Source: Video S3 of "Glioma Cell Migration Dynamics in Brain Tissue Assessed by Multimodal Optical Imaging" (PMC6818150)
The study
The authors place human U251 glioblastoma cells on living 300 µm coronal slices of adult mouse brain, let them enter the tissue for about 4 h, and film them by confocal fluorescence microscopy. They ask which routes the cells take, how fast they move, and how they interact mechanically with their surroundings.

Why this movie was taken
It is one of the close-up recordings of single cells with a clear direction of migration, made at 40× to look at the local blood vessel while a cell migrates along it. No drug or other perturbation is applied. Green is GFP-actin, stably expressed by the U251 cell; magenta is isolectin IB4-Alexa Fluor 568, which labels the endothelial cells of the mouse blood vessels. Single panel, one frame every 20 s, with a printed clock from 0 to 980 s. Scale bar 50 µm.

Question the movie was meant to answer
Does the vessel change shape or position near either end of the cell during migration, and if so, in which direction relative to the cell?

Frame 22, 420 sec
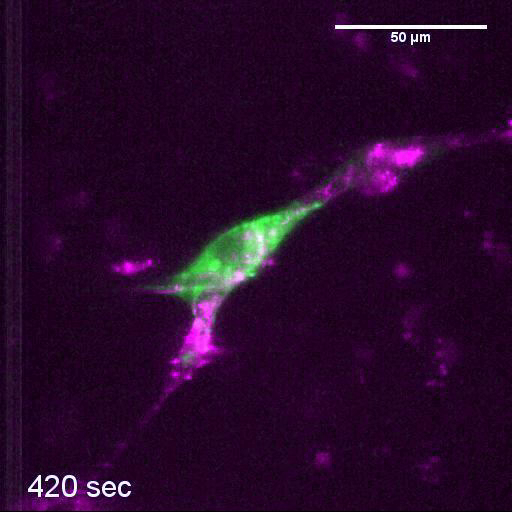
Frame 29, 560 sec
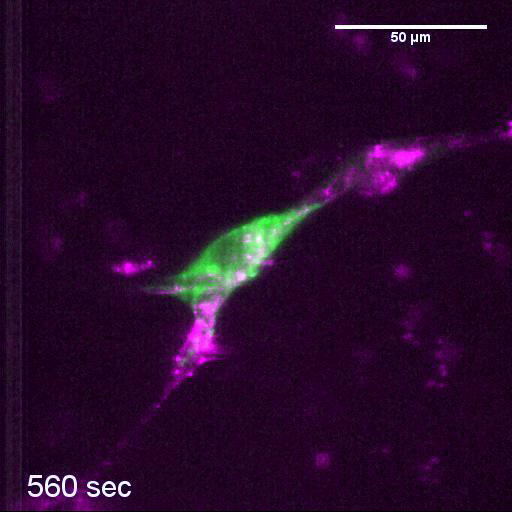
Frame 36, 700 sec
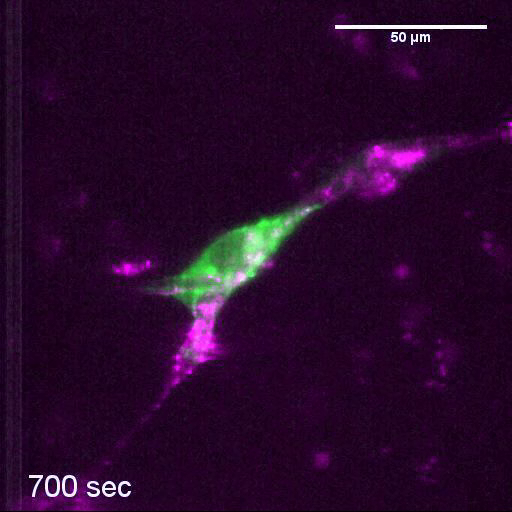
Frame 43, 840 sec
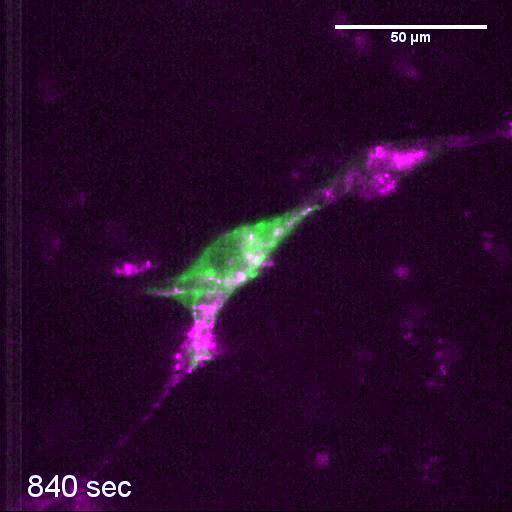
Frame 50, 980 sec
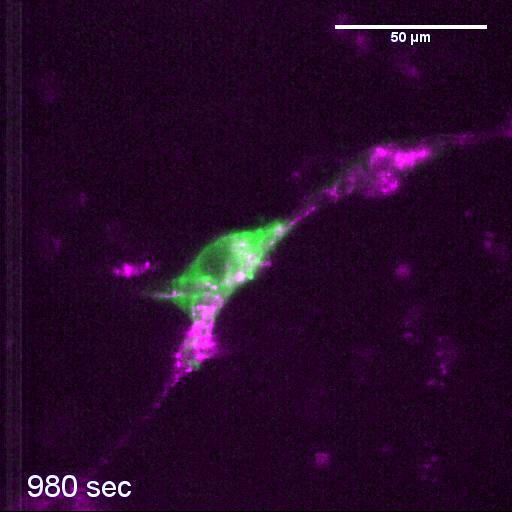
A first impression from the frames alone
The rear releases abruptly, yet the pulled-in vessel ahead does not relax. Seen: between 960 and 980 s the tail jumps 6-8 µm and the isolectin spots just behind it recoil by about 0.5-1 µm, while the front edge and the endothelium ahead stay nearly in place. Inference: if front and rear grips were the two ends of one contractile cable, losing the rear would drop the tension and let the vessel ahead slide outward. Its absence suggests that the front load is balanced elsewhere (mid-body, side process), that the front wall has deformed plastically or viscously, or that tension ahead had already dissipated during the plateau after 600 s. The spontaneous release acts as a natural cutting experiment that separates these models. A front recoil slower than 20 s would be missed because the movie ends here.

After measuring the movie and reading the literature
Vessel ahead moves little when tail lets go
In one filmed brain tumour cell, the tail suddenly let go of a blood vessel and the vessel behind sprang back 0.5-0.9 µm, while the vessel ahead moved outward only about 0-0.4 µm within the 20 s that were filmed, depending on how tissue drift is handled.

What this film cannot test comes first. It holds one release, in one cell, seen across one 20 s interval in its last frame. There is no later footage, no force or stiffness measurement and no second release in the three other movies opened.

The release is real. The tail edge jumps 3-7 µm, and the vessel behind springs away by 0.6-0.9 µm, or 0.45-0.76 µm after background-drift correction, several times the scatter of ordinary steps. It had begun to slip about two minutes earlier.

The statement that the vessel ahead does not relax needs narrowing. Without correction, four of four patches ahead move outward by only 0.01-0.12 µm. Referred to background spots they move 0.14-0.34 µm, though only the neck patch exceeds every earlier step. The background may be drifting or may itself be carried by the recoil, so I give 0-0.4 µm. Shifts of 0.3 and 0.9 µm added artificially were recovered, so a front recoil of 0.9 µm is excluded. The front is slower or weaker to relax than the rear, not shown to be motionless.

Other parts move too. Spots over the cell body go forward by 0.56 µm, the side process by 0.39 µm and a lectin-labelled cluster beyond its tip by 0.19 µm. That suggested the body and process hold the load. Two checks did not support it: pixels outside the cell beside the mid-body barely move (+0.04±0.15 µm), and in 48 earlier intervals small rear steps did not coincide with steps elsewhere. The first is noisy and the second is near the tracking limit. The body signal also shrinks under strong green subtraction, so it may be cell contents rather than vessel.

I therefore conclude that rear detachment releases a recoil that fades along this attached cell before it reaches the vessel ahead (probability 0.5). Why it fades is untested. A slow or plastic front wall, unequal stiffness at the two ends, or tension already lost in the plateau remain possible. The first reader's idea that the event separates these models is not borne out; it excludes only a matched elastic cable responding fully within 20 s.

The source paper plots both ends of this cell in Fig. 5B and 5C and attributes the rear relaxation to elastic recovery, but in what I read does not compare the ends at release. Its supplement page with close-up cells shows other cells. The nearest opened paper, PMC6414652, describes trailing-edge failure, matrix recoil and forward jump in synthetic fibres. What is left as new is one paired front-and-rear measurement on a brain vessel.

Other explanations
1. Slow or plastic front wall: the load ahead is lost but the wall has not yet moved. Probability 0.22. For: the small drift-corrected outward steps at 4 of 4 front patches could be its start. Against: the vessel behind recoils within 20 s. Not testable; the film ends.
2. Single contractile cable with unequal stiffness at its ends, the front relaxing by a third or so of the rear. Probability 0.15. For: drift-corrected front 0.14-0.34 against rear 0.45-0.76 µm. Against: the front had yielded 4-5 µm to pulling. No stiffness known, so not excluded.
3. Front tension already gone after 600 s. Probability 0.1. For: pull-in nearly stops. Against: front spots still creep in by 0.44 and 0.22 µm at 600-840 and 840-960 s, while the neck does not (+0.17, +0.07).
4. Drift or focus explains the front-rear difference. Probability 0.03. Drift changes the front value but the rear step stays at 0.45-0.9 µm under both corrections.
Excluded: a matched two-ended elastic cable in which the front recoils by 0.9 µm within 20 s.

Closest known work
Nearest opened: PMC6414652 (Wang 2019). Cells in deformable fibre matrices stretch fibres; trailing-edge adhesions fail; matrix recoils and the body jumps forward, with forward and rearward bead displacements from the former trailing edge. Same: abrupt rear failure, recoil behind, body forward. Different: synthetic fibres; no front-wall test in the passages read. Left as new: one example on a vessel in brain tissue, with front and rear wall measured in the same interval.
PMC6818150 (source, opened): pulling ahead, relaxation behind, not compared at release.
PMC6863396 (opened): active rear retraction through caveolae and RhoA; no front-wall displacement in the passages read.
PMC7490296 (opened): review of forces in neuronal migration.
PMC7984637, PMC7136340: seen in search only.
Lead from memory only: Munevar, Wang and Dembo 2001, fibroblasts, recalled as rear detachment leaving overall traction unchanged. The guessed id was not in the collection and searches did not return it. If right, it is a direct precedent.

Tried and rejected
My earlier claim that the front moves at most about 0.2 µm: withdrawn, since drift correction gives up to 0.34 µm, or 0.40 relative to prior creep. Mid-body and process as demonstrated load carriers: downgraded after the outside-cell test. First tracking boxes misplaced. Template tracking jumped to false matches for the far strand and mid-edge early on. Green displacements too noisy at front and rear vessel. Off-vessel S4 patch with 8.2 µm summed drift not used; the final step in the a check printout is printed twice and counts once.

